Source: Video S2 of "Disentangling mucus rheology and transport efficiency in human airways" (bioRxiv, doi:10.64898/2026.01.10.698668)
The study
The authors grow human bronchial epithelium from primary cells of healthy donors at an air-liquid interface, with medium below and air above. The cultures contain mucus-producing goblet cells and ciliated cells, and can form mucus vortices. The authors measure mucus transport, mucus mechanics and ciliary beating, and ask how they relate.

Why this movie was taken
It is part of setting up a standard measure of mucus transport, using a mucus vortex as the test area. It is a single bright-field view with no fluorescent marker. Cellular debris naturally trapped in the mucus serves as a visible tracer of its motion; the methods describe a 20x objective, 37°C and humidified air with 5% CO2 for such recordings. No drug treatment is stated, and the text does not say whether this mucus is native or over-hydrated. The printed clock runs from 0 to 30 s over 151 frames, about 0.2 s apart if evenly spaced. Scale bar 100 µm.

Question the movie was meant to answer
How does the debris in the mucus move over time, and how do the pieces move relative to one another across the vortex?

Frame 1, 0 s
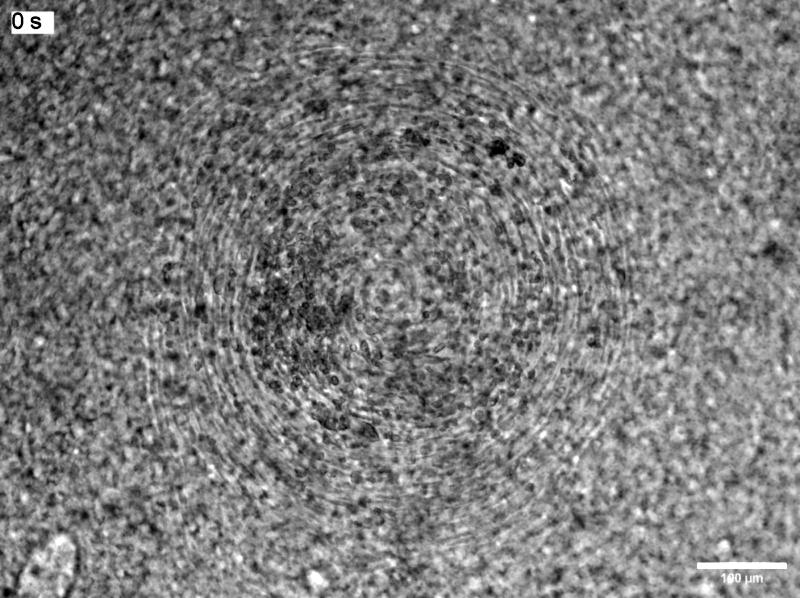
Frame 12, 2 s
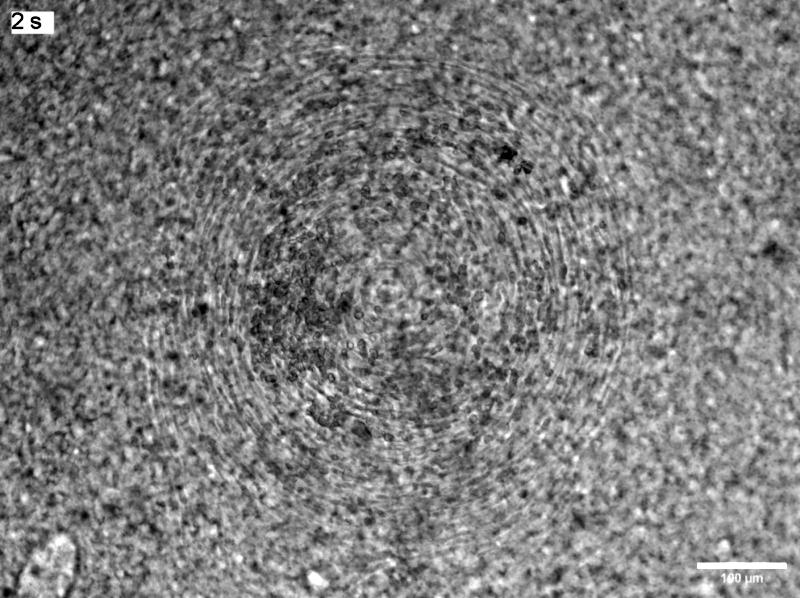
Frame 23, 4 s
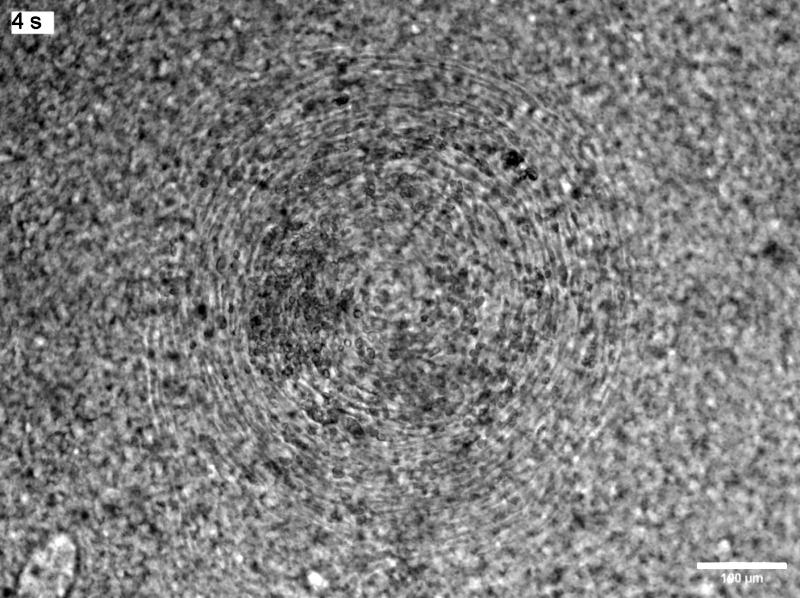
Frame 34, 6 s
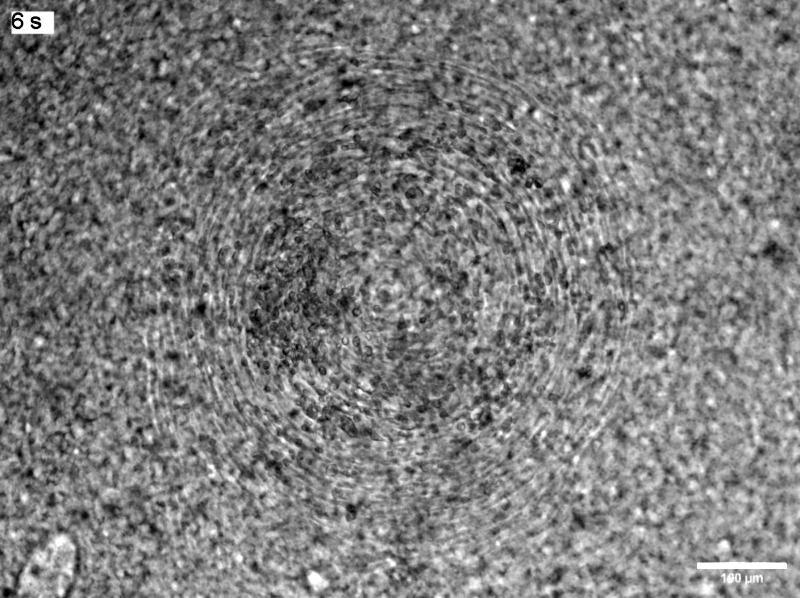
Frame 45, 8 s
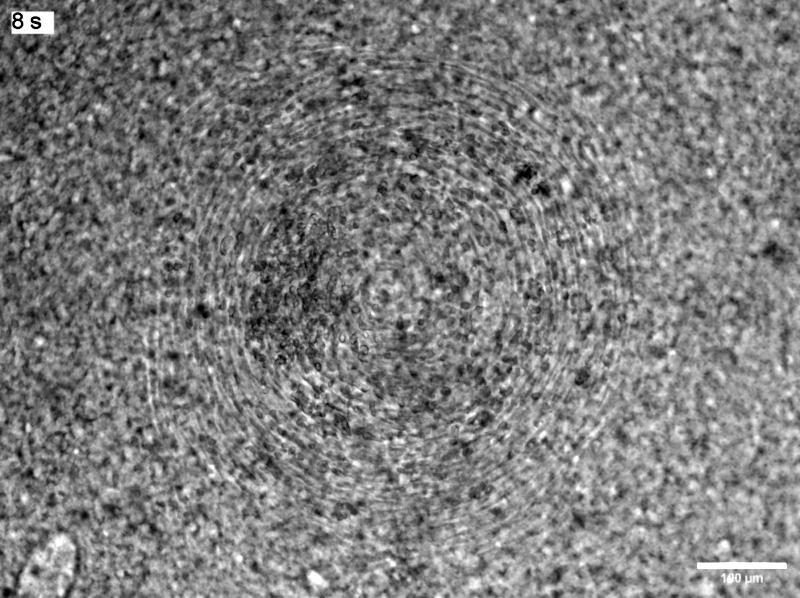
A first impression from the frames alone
A non-rotating concentric texture lies within the rotating mucus and ends about where the rotation ends. Seen: debris turns by about 39-41° in 30 s, while much of the fine concentric striation stays in place. The grain outside shows no such circular order. The striated zone and the turning zone share a centre and have roughly the same extent. Established: in other airway cultures, swirls overlie circularly arranged ciliary beat directions, and beats can reorient along the flow. Inference: the striations may be a structural imprint of the vortex on the surface, such as aligned apical cell or cilia texture, or a static mucus layer combed by long-lasting flow. If so, a single bright-field image could reveal the local drive direction. Subtracting this movie's own temporal mean would also leave fixed arcs, but full subtraction should erase the static grain outside, which remains. Partial subtraction, blending or smoothing is not excluded.

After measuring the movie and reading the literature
Faint still rings under rotating mucus, unproven
In one movie of mucus turning like a disc on lab-grown human airway cells, much of the fine pattern stays still, but whether that still part is itself arranged in circles is only weakly supported, was not seen in the one other swirl that could be tested, and cannot be settled from a 39-degree turn.

Airway mucus in these cultures turns as a disc driven by cilia below. The first reader saw fine rings that seemed not to turn with it. The tests that would name their source (a focus series, washing, a beat map, a recording of a full turn) cannot be run on these files, and the one repeat I could test came out against the claim.

The firm part is simple. The mucus turns 39.3 degrees in the 30 s clock. When frames 24 s apart are compared, one correlation peak lies at zero rotation and a smaller one where the debris has gone. The still pattern is nearly the same in both halves of the movie (0.957-0.982 inside the swirl). So still material is seen through moving mucus, as expected for a cell layer under a clear gel.

The circular look is also real in single frames: tangential order is 0.21-0.24 at mid radii and 0.06-0.08 outside, and it follows local motion in 196 moving tiles. But those measures mix still and moving material, and the debris is itself stretched along the flow.

Whether the still part is circular is the weak link. For arcs the rotation can separate (m>=5), its order exceeds that of the outside grain in 3 of 5 radial bands, at z 2.0-2.8 without correction. For shorter arcs (m>=10) only 1 of 5 bands passes. Longer arcs slide along themselves and cannot be assigned. I put true fixed circular order at 55-60%.

Strong blending of frames with their average is unlikely: it would leave a correlation of 0.3-0.5 between the still map and the moving part's mean, and none above 0.083 was found. Weak blending is not excluded.

In the over-hydrated swirl of S3 the still grain has no circular order, though the main movie shrunk to that scale keeps its ring signal. So the count is one swirl for, none of one other. The S4 close-up gave the same texture-to-beat excess with cilia arrested, so it says nothing.

The paper does not describe a fixed texture. Its Fig 1B, apparently this vortex, removes still structure. Circular ciliary order under swirls is known from the same group (PMC5799192, PMC7242329). If the order is real, the ciliated surface (30%) or a combed mucus film (22%) could carry it; neither is tested. Nearly as likely (28%), the rings belong to the turning mucus and the still grain is ordinary. What would be new, reading drive direction from one still image, is not supported beyond this single movie.

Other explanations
(1) Rotating rings in the mucus, plus debris elongated along the flow, make the whole concentric look, while the static grain is isotropic: about 28%. For: most of the ring effect is in m<5; no significant static excess at m>=10 in 4 of 5 bands; moving part alone raises frame anisotropy. Against: m>=5 net excess at z 2.0-2.8; at m=3-4 the mean-to-frame amplitude is about 0.9 at r 180-220 px where about 0.8 is expected if all rotates (inference).
(2) Thin static mucus film or threads combed by flow: about 22%. For: thin, long-looking arcs; absence in the over-hydrated swirl. Against: nothing here shows such a layer.
(3) Temporal averaging, blending or background subtraction: about 8%. Against: the static map's correlation with the moving part's window mean stays within +/-0.083 over all windows and offsets; blending strong enough to make rings needs beta 2-4 and would give 0.3-0.5; outside grain is intact. Not excluded: weak blending, up to about +/-0.25 to 0.5. Raw files are not available.
(4) Refraction or shadowing by the mucus disc: about 5%. Untested.
(5) Motion blur of beating cilia within an exposure: a form of the ciliary reading, untested.
The remaining few per cent are mixtures or causes not listed.

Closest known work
PMC5799192 (opened at passages), nearest: same group. Ciliary beats have circular order under mucus swirls, and the mucus can rotate as a rigid body. Same: a stationary, circularly ordered surface under a rotating disc. Differs: read from beat motion, not from still bright-field texture. What would be left as new is only a static-image readout of that order, which is weakly supported here and did not repeat.
PMC7242329 (opened at passages): beat directions align along mucus streamlines within 24 h, and order is lost within three days of washing mucus off. A mechanism for an imprint; no static texture in the passages read.
PMC10661087 (abstract opening only): bundled mucus strands stick to MUC5AC threads; bears on the adherent-mucus rival.
PMC4975472 (abstract opening only): model of swirling mucus flow.

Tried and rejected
Measurements against the reading: S3 right has no circular static order; m>=10 static excess is not significant in 4 of 5 bands, and m>=5 not in 2 of 5; outside grain also exceeds the null by about 0.07; lag-24 s cross-correlation shows no long-arc shoulder or ring pedestal; the moving part is itself tangentially elongated.
Half-width of static texture: 4-4.5 px at all inner radii, not growing with radius; this speaks against rotational blur but also shows the grain is short.
S4 texture against beat axis: excess 0.03-0.05, as large with cilia arrested, so estimator bias.
S3 left median alignment 0.29-0.36: averaging of moving mucus, since frame 1 gives 0.007-0.095.
'Frame minus median' alignment inherits the median's arcs and was not used.

